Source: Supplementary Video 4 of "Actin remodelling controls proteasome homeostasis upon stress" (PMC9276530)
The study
The authors use budding yeast (Saccharomyces cerevisiae, BY4741 background) to ask how cells control translation of the mRNA for Adc17, a chaperone that helps assemble the proteasome, when the kinase complex TORC1 is inhibited with rapamycin.

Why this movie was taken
It illustrates a SunTag reporter used to follow translation of single mRNAs in living cells. PCP-GFP (green) binds stem loops in the ADC17-SunTag reporter mRNA and labels the mRNA whether or not it is translated. scFv-mCherry (magenta) binds the SunTag peptide repeats as they are made; unbound scFv-mCherry can also give diffuse signal. A spot with both colours (white where they overlap) is read as an mRNA being translated, a green-only spot as one that is not. Single merged panel, 120 frames; the printed clock runs from 00:00 to 00:59, presumably min:s, so about 0.5 s per frame. Scale bar 3 µm. The caption does not say whether these cells had rapamycin, nor the exact genotype. Cell outlines are not marked.

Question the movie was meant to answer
Which reporter mRNAs carry SunTag signal, and how do the green and magenta spots behave relative to each other over time?

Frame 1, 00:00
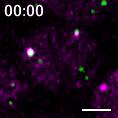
Budding yeast cells here carry a reporter that shows single mRNAs and their protein products together. PCP-GFP coats stem loops in the ADC17-SunTag mRNA, so it reports the transcript whether or not ribosomes are on it. As ribosomes make SunTag repeats, scFv-mCherry binds the emerging chains, and a transcript with several ribosomes concentrates scFv above the free pool. TORC1 normally supports bulk translation, and the study asks how Adc17, a proteasome-assembly chaperone, is made when TORC1 is inhibited. Whether these cells received rapamycin is not stated.

At the start, the reporter mRNAs are in mixed states. Two carry strong scFv with PCP, consistent with active translation; the brighter is probably a heavily loaded polysome or several clustered transcripts. In the other, the two signals are slightly offset, perhaps because nascent chains extend from the RNA or because it moved between exposures. Other PCP spots have little or no scFv, as expected of untranslated mRNAs, while a few faint ones are ambiguous. One strong scFv spot lacks detectable PCP, so it may be released or aggregated SunTag protein, or an mRNA poorly labelled by PCP. The surrounding scFv haze is probably unbound antibody in the cytoplasm. One frame cannot show whether paired signals belong to one particle; travelling together would support that.

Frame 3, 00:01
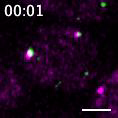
The two translating mRNA particles keep their PCP and scFv signals together for about a second, which supports reading each pair as a transcript carrying its own nascent SunTag chains rather than a chance overlap. Within each pair the scFv offset changes direction: in the fainter particle it swings from below the PCP to beside it, and in the brighter one scFv now protrudes on the side away from PCP. A fixed camera misalignment would not do this, so the complex is probably tumbling or moving between exposures. These changes do not show ribosomes starting or finishing.

Several weakly labelled mRNAs vanish or change place within half a second, including one of two neighbouring PCP spots. That is too fast to infer decay; small mRNPs probably diffuse out of focus. One strong PCP spot persists with little scFv, consistent with an untranslated mRNA. The scFv-only body shifts about 0.4 µm, still without PCP, which favours mRNA-free SunTag protein but does not exclude unlabelled mRNA.

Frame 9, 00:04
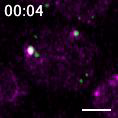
The two translating mRNA particles stay almost anchored for 3 s, each ending about 0.25 µm from where it began, with PCP and scFv still together. This strengthens the case that each is one transcript, or a cluster, carrying its own nascent chains. Both lie near the edge of the cell suggested by the scFv haze, so a heavy polysome load may be slowing them, or they may be tethered near the cortex. The fainter pair flickers between overlap and scFv lying to the same side, so my tumbling explanation is less secure; exposure timing or video processing could contribute. Its weaker scFv now is not evidence that translation stopped.

PCP-labelled mRNAs with little scFv are more mobile. One or more repeatedly appear beside the brightest particle and vanish, probably by leaving focus. The strong PCP spot I called persistent is also lost by 00:02. The scFv-only body drifts about 0.5 µm, apparently in a neighbouring cell, so these two particles are unlikely to have released it.

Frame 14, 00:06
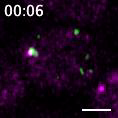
The brightest translating particle now keeps an mRNA neighbour that carries little scFv. Throughout these roughly 2 s, a PCP spot stays about 0.5-0.8 µm away and finally partly merges with it. That amends my view that such spots only appear there and vanish: this one may be confined in the same cytoplasmic patch or linked to the particle, though two optically overlapping mRNPs remain possible. If it is a separate transcript, it is probably untranslated, so proximity to a polysome does not by itself imply translation.

The fainter translating mRNA holds its position and PCP, but after a moment of clear overlap its scFv becomes weak and displaced. Yeast ribosomes probably need tens of seconds or more to finish a long SunTag reading frame, so focus or exposure changes are likelier than run-off.

On the opposite side of the cell, PCP-labelled mRNAs with weak scFv keep changing position; one is now streaked, perhaps by movement during exposure. The scFv-only body drifts about 0.7 µm, still without PCP.

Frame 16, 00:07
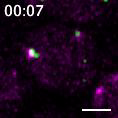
The brightest translating particle and its scFv-poor mRNA neighbour stay close for another second. The neighbour sits about 0.5-0.6 µm away on the same side and now separates into a distinct PCP spot, while the main particle keeps overlapping PCP and scFv. About 3 s of proximity favours local confinement or a link over a chance passage, and suggests two RNA-containing bodies with very different nascent-chain loads. The fainter translating particle shifts only about 0.2 µm; its scFv stays weak, so its translation state is less certain.

Across the cell, the less-translated mRNAs remain mobile. Where one was streaked, two separate PCP spots appear half a second later, so my motion-streak reading is uncertain: these may be two mRNAs. Of four PCP spots there, only two faint ones are then detectable, too fast to imply decay; diffusion out of focus is likelier. The scFv-only body moves about 0.3 µm, still without PCP, consistent with mRNA-free SunTag protein.

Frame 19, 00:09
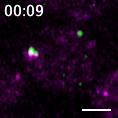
The two translating mRNA particles remain held in place for another 1.5 s, and the brightest keeps its neighbour about 0.5 µm away. This extends their proximity to roughly 5 s and strengthens the case for a link or shared confinement. The neighbour, previously PCP with little scFv, now shows some scFv overlap. It could carry nascent chains after all, which weakens my reading of it as untranslated. However, scFv has also shifted off part of the main particle's PCP toward the neighbour, so blur or tumbling of the bright polysome between exposures could explain this without new initiation. The fainter particle moves only about 0.3 µm and its scFv remains weak.

The less-translated mRNAs behave differently. One stays nearly still for about a second, then a PCP spot appears about 0.7 µm away, either a jump or a different transcript. Another disappears and returns nearby within a second, supporting focus loss over decay. The scFv-only body drifts about 0.7 µm, still without PCP.

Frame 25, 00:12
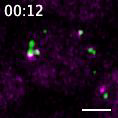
The scFv-rich body in the adjacent cell acquires a PCP-labelled mRNA partner, and the two stay together for about 2.5 s. They begin partly overlapped, coincide fully around 00:10, then end about 0.7 µm apart. My reading of this body as mRNA-free is therefore doubtful: it may be a translating mRNA whose PCP was out of focus or weak, although a passing mRNA lingering beside released SunTag protein remains possible.

The neighbour of the brightest particle keeps scFv overlap and is now resolved about 0.7 µm away, so it more probably carries its own nascent chains. A different mRNA, with almost no scFv, arrives about 1.4 µm away, closes in, pulls back and returns to touch the particle. It looks untranslated yet loosely confined there, so closeness to a polysome does not bring detectable SunTag synthesis in these seconds. The fainter translating mRNA regains scFv around 00:11, supporting a focus or exposure change over run-off.

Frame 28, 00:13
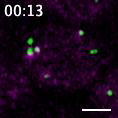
The scFv-rich body and the mRNA beside it in the adjacent cell now part company, which favours two separate objects. Their separation grows to about 1.2 µm within half a second, then the scFv body fades and is lost while the PCP-labelled mRNA persists. This weakens my idea that the body was a translating mRNA with poorly detected PCP; released SunTag protein drifting out of focus fits better. The mRNA still overlaps some scFv, so its own translation is unresolved.

The brightest translating particle loses nearly half of its scFv within about a second while its PCP hardly changes. Yeast ribosomes add roughly 3-10 amino acids per second (PMC9067459), so independent ribosomes could hardly unload that fast; the scFv-rich part probably turned or moved out of focus. Its neighbour keeps PCP and scFv together throughout, about 0.7 µm away, strengthening the case that it carries nascent chains. The scFv-poor mRNA breaks visible contact with the main particle but stays 1.0-1.1 µm from it without clearly gaining scFv, so it remains in the same patch.

The fainter translating mRNA barely moves and keeps scFv overlap. A dim, partly scFv-positive mRNA appears elsewhere in the cell, probably entering focus rather than newly made.

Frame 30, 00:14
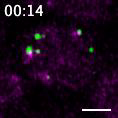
The scFv-poor mRNA moves away from the brightest translating particle. It travels about 0.9 µm in a second, mostly in the last half-second, ending about 1.6 µm off with PCP still strong and little scFv. This weakens my reading that it was confined in that patch; a freely diffusing, probably untranslated mRNP passing through fits better. A faint spot now beside it has weak scFv, but may be another mRNA.

The translating neighbour instead stays 0.8-0.9 µm from the main particle. Its scFv dims but still overlaps PCP, too briefly to imply run-off. The dim scFv-positive mRNA elsewhere persists and shifts only about 0.2 µm, much like the fainter translating particle, so it may be another transcript slowed by its ribosome load.

Across the cell, two scFv-poor PCP spots become one. In the adjacent cell, the mRNA outlasts its former scFv companion by less than a second before vanishing, probably out of focus, leaving its translation unresolved.

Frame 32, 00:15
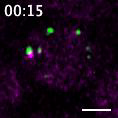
The scFv-poor mRNA continues away from the brightest translating particle, jumping about 1.4 µm in half a second, then moving only about 0.1 µm and ending some 3 µm off. It still has strong PCP and little scFv. If this is one mRNA throughout, it moves like a free, probably untranslated mRNP rather than one confined beside the polysome. Its route follows the cell's rim, and the other PCP spots now also lie in the outer cytoplasm, leaving the centre empty. A large organelle, probably the vacuole, may restrict these mRNPs to a peripheral shell. Its faint companion is now on the other side, so the mRNA may have passed a slower transcript; a lasting link is unproven.

The mRNAs carrying nascent chains again move little. The brightest particle stays in place and regains much of the scFv it had lost by 00:13, which confirms a reversible change rather than run-off. Its neighbour, now about 1 µm away, briefly regains strong scFv, again arguing against run-off. The fainter translating mRNA shifts about 0.1 µm while its scFv weakens, too briefly to mean termination.

Across the cell, the single PCP spot gives way to two dim ones about 0.9 µm apart, perhaps two overlapping mRNAs separating, or others entering focus.

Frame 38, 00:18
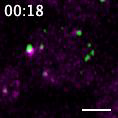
The scFv-poor mRNA near the brightest translating particle now pauses, moving about 0.5 µm by 00:16 and then almost stopping for a second. So the free diffusion I inferred from its big jumps may alternate with pauses, or those jumps may have joined different mRNAs. By 00:17 its PCP signal resolves into two scFv-poor spots about 0.7 µm apart, then only one dim spot remains. At least two mostly untranslated mRNPs were probably overlapping there and then left focus; this is too fast to imply decay.

The translating mRNAs stay slow. The brightest particle regains PCP-scFv overlap at 00:16, then shows the offset again, so that offset does not track translation. Its neighbour keeps its nascent-chain signal but drifts to about 1.3 µm away, which weakens a rigid link. The slow, dim transcript elsewhere gains scFv, with no clear sign that initiation rather than focus is responsible.

Across the cell, scFv-poor mRNAs keep rearranging, from two visible spots to three. A PCP-scFv spot also appears in an adjacent cell, probably entering focus.

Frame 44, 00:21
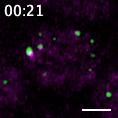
Ribosome-loaded mRNAs stay confined for another 3 s, but low mobility no longer distinguishes them from untranslated ones. The brightest particle and the slow, dim transcript barely move, and the translating neighbour stays roughly 1.2 µm from the former. Their PCP-scFv balance flickers, as does that of the fainter translating mRNA, whose scFv alternates between overlap and one side, so no start or stop of translation can be read.

An mRNA with little scFv touches that fainter particle at 00:20, then separates to about 1.7 µm within a second, so this contact is probably a passing encounter. Along the far side of the cell, scFv-poor mRNAs merge at 00:19, break into dim spots, regroup and disperse, arguing against a stable RNA granule.

In an adjacent cell, however, a strong, mostly scFv-poor mRNA enters the field and drifts only about 0.9 µm in 2.5 s. A dim one near the brightest particle also lingers. I therefore linked slowness to ribosome load too readily; crowding or tethering could also slow mRNPs.

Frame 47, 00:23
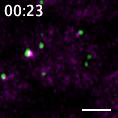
The brightest translating mRNA keeps its nascent SunTag chains while staying within about 0.2 µm of its position. Its scFv swings from below the PCP to beside it, while scFv on the fainter translating mRNA stays on the opposite side. A single shift between channels cannot explain opposing offsets, so tumbling, flexible nascent chains or movement between exposures regains support. The translating neighbour drifts to about 1.6 µm from the brightest particle, further weakening a link, and carries less scFv, too briefly to imply termination.

In an adjacent cell, a PCP spot brightens with scFv, nearly vanishes, then returns half a second later within about 0.2 µm with both signals. If it is one mRNA, a focus excursion fits better than decay or run-off. The slow, scFv-poor mRNA in the other adjacent cell disappears just as abruptly; a focus change could explain that too, so its confinement may or may not have ended. Across the main cell, scFv-poor mRNAs blur together, fade and reappear as two spots, again arguing against a stable granule.

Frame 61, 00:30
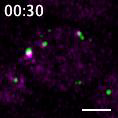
The brightest translating mRNA keeps its nascent SunTag chains in place for 7 s, moving about 0.1 µm, and scFv returns to one side of the PCP and mostly stays there from 00:25. That is more settled than free tumbling predicts, so a tethered polysome or chromatic shift gains weight, though neither explains the opposite offset on the fainter one. The neighbour drifts to about 1.9 µm away, loses and regains scFv, so the dip at 00:23 was not termination.

The slow, dim transcript brightens at 00:24, then fades over several seconds to scFv haze. Because PCP fades too, focus loss, perhaps with bleaching, fits better than run-off.

Beside the fainter translating mRNA, a separate scFv-poor PCP spot appears about 0.5 µm away at 00:25 and again at 00:30, suggesting repeated visits by an untranslated transcript. In one adjacent cell, an mRNA stays within about 0.7 µm for 2.5 s, is PCP-rich with little scFv by 00:25, then is lost. In the other, a PCP spot comes and goes within about a micrometre and is strong, with little scFv, at 00:30: again slow movement without obvious translation, if it is one transcript. The far-side scFv-poor mRNAs disperse out of view.

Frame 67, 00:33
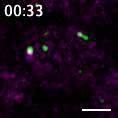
The brightest mRNA still holds its nascent SunTag chains, shifting only about 0.2 µm. Its scFv closes onto the PCP by 00:32, then partly protrudes on the same side again. I made the offset sound too settled at 00:30, since a fixed chromatic shift alone would not close; flexible nascent chains or motion between exposures could contribute. Its neighbour's scFv flickers and it ends about 1.6 µm away, so its outward drift has paused.

The fainter translating mRNA also stays put while scFv-poor PCP spots circulate beside it. One separates, two lie about 1-1.5 µm away, then a PCP-rich extension reaches back to it by 00:33. These mostly untranslated mRNPs may be sharing a pocket of peripheral cytoplasm rather than being bound to the polysome; none clearly gains scFv.

In one adjacent cell, the PCP-rich mRNA drifts about 1.1 µm, then dims abruptly, probably leaving focus. In the other, an mRNA hops about a micrometre between frames before vanishing, so its earlier confinement was temporary.

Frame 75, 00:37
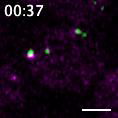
The fainter translating mRNA holds its position for most of these 4 s while a mostly untranslated mRNA comes and goes beside it. The companion separates and dims at 00:33; a strong PCP spot then lies about 1.4 µm away at 00:34 and is lost half a second later. A strong spot is back within 0.6 µm by 00:35, merges at 00:36 and ends about 0.7 µm away, without clear scFv gain. If this is the same mRNP seen since 00:25, repeated return favours shared confinement or a loose link over the passing encounter I inferred earlier; successive visitors remain possible. Around 00:33-00:34 the translating particle itself loses much of its PCP twice but keeps scFv, recovering each time, so a brief absence of PCP need not mean released protein.

The brightest mRNA keeps its nascent chains while drifting slowly, about 0.3 µm. Its neighbour also retains both signals, but moves mostly in the last second and ends about 1.8 µm away, arguing against a rigid connection. In an adjacent cell, a compact scFv spot briefly overlaps some PCP, then remains nearby with little or none; whether it is released SunTag protein is unresolved.

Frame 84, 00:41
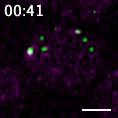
The fainter translating mRNA separates from its mostly untranslated company while keeping its nascent SunTag chains. A scFv-poor mRNA 0.7 µm away merges with it at 00:38 and stays as a PCP-rich flank through 00:40. By 00:41 two PCP spots with little scFv lie roughly 1-1.5 and 2.3-2.8 µm away, leaving a compact spot where PCP and scFv coincide. Two transcripts may have been overlapping there, or one entered focus. Their departure fits loose confinement better than a lasting link, and neither visibly gains scFv.

This exposes a weakness in my earlier notes: part of this particle's PCP-scFv offset probably came from unresolved neighbours, so its opposite direction is poor evidence against a channel shift.

The brightest particle's scFv stretches away from PCP at 00:40, then largely closes by 00:41 as it drifts about 0.25 µm. Its neighbour stays about 1.5-1.9 µm away, with fluctuating scFv, while dim mRNAs appear nearby, probably entering focus rather than newly transcribed.

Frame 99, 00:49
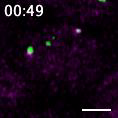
The brightest particle abruptly loses nearly half of its scFv in the half-second at 00:44 and stays low through 00:49, while its PCP hardly changes. Bleaching should dim all scFv together, but the surrounding haze does not drop and the fainter particle does not lose scFv. Ribosomes finishing independently also could not clear so many chains at once at 3-10 amino acids per second (PMC9067459). The scFv that protruded from the PCP at 00:43-00:44 is what is lost, so an scFv-rich part of the complex, or released SunTag protein beside it, probably turned, left focus or detached. Some scFv remains, so translation has not clearly stopped.

The fainter translating mRNA moves the other way. It shifts only about 0.1 µm over 8 s and keeps its nascent chains, but PCP weakens as its company leaves, so scFv now at least matches PCP, as it did at the start. Both scFv-poor spots are gone by 00:43, and one reappears about 1 µm away at 00:46 before being lost, so loose visiting fits better than stable binding.

The neighbour holds about 1.5 µm from the brightest particle until 00:45, then drifts out to about 2 µm with variable scFv. From 00:46 dim PCP spots recur about 0.8 µm from it, on different sides and with gaps, so a link is unproven. In an adjacent cell, a particle with both signals enters at the field edge.

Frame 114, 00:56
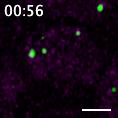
The translating neighbour turns back toward the brightest mRNA particle, closing from about 2 to 1.3 µm in small steps over 7 s. With its earlier outward drift, this fits slow, constrained movement in shared cytoplasm better than steady separation or a rigid link. Its scFv fluctuates, strong at 00:50, clear at 00:54, low at 00:55 and overlapping PCP again at 00:56, so it probably keeps nascent SunTag chains throughout.

The brightest particle recovers scFv only briefly and partly, around 00:50 and 00:53, and on average stays about 40% below its level before 00:44. Recovery within half a second fits movement or turning of an scFv-rich part better than reloading of ribosomes; the lasting deficit could mean that some chains have left, but the movie does not show them leaving. The neighbour's dim companion flickers, with a spot last seen beside it at 00:51, and later dim spots do not follow it, so I no longer think it was carried along.

The fainter translating mRNA stays within about 0.3 µm, its scFv mostly matching or exceeding its PCP. In an adjacent cell, a strong PCP particle with little scFv moves in from the field edge; it is probably mostly untranslated, though a scFv-richer spot stood there at 00:51.

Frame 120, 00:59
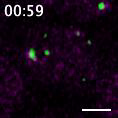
The reporter mRNAs end the minute without a clear start or finish of translation. The brightest particle still carries scFv, consistent with nascent SunTag chains, and at 00:58 a weaker PCP lobe spreads from it toward its neighbour, resolving into a small tail with some scFv by 00:59. The particle's total PCP rises by about a fifth or more over these 3 s without a matching lasting rise in scFv. A second transcript therefore probably joined it or came into focus, rather than one polysome simply changing shape. This revives my first idea that it may be a cluster, and its changing scFv protrusion is a poor measure of ribosome load.

The neighbour keeps both signals but drifts back out to about 1.5 µm. The fainter translating mRNA stays put; its scFv nearly vanishes at 00:58 together with much of its PCP, and both return within half a second. That joint dip is a focus excursion, far too fast for run-off and reloading.

Dim mRNAs reappear across the cell, some with slight scFv overlap, probably entering focus. The strong, scFv-poor mRNA in an adjacent cell ends about 0.2 µm from its start, again showing that slow movement need not mean translation.

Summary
Each ADC17-SunTag mRNA binds PCP-GFP whether or not it is translated. Ribosomes on it make SunTag chains that collect scFv-mCherry, so PCP with concentrated scFv reports translation. At 00:00 two mRNA particles carry strong nascent-chain signal. Both persist through the minute in the outer cytoplasm of the main cell, moving only a few tenths of a micrometre over most intervals. A neighbour of the brightest one gains scFv at about 00:09, is resolved by 00:12, and drifts between roughly 0.7 and 2 µm away without a fixed link. scFv-poor mRNAs mostly jump, meet or vanish within a second or so (00:14-00:18), probably by diffusing through focus. Some are slow or return repeatedly beside the fainter translating particle (00:25-00:41). Nearly all PCP spots stay in a shell within about 2 µm of the cell edge, leaving the centre empty. An scFv-rich body in an adjacent cell meets an mRNA at about 00:10 and separates by 00:13. At 00:44 the brightest particle abruptly loses nearly half of its scFv, while the fainter one becomes scFv-rich relative to PCP; no start or finish of translation can be identified.

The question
The movie answers this partly. The two persistent particles and, later, the neighbour carry SunTag signal, best seen at 00:00, 00:18 and 00:33. PCP and scFv stay together in the same places for tens of seconds, supporting nascent chains on mRNA over chance overlap, although their offset and ratio change within half a second. Strong PCP spots with little scFv, as at 00:00, 00:18 and 00:59, are probably untranslated. The scFv-rich body without PCP at 00:00 and 00:09 probably holds released SunTag protein. Dim spots and touching particles remain ambiguous. Without a stated treatment or a comparison, the movie cannot show how TORC1 inhibition affects translation.

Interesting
1. The translating particles are slow. In fibroblasts, ribosome load slows β-actin mRNA (PMC4764586), and cortical actin or endocytic sites could also tether these. Location alone is weak evidence for tethering: untranslated mRNAs share the same shell, probably because a large vacuole fills the centre, and the brightest particle lies about 1 µm inside the haze edge. Slow scFv-poor mRNAs argue against load alone. Test: mark membrane, vacuole and actin patches, track in 3D, then disrupt actin with latrunculin or block initiation.

2. The brightest particle's scFv falls in one step at 00:44 and recovers only partly and briefly. A step with steady PCP and haze argues against bleaching, and it is too fast for ribosomes finishing independently. An scFv-rich part turning, leaving focus or detaching fits better; confidence is moderate that it was not run-off, low on which of these it was. Test: fast 3D imaging of both channels at once, compared with cycloheximide and puromycin.

3. Untranslated mRNAs repeatedly appear beside the fainter translating particle without clear scFv gain. They may share a cytoplasmic pocket or bind weakly; confidence is low because identities are uncertain and the peripheral shell already crowds them. Test: two differently labelled reporters, with 3D tracking against positions randomised within the shell.

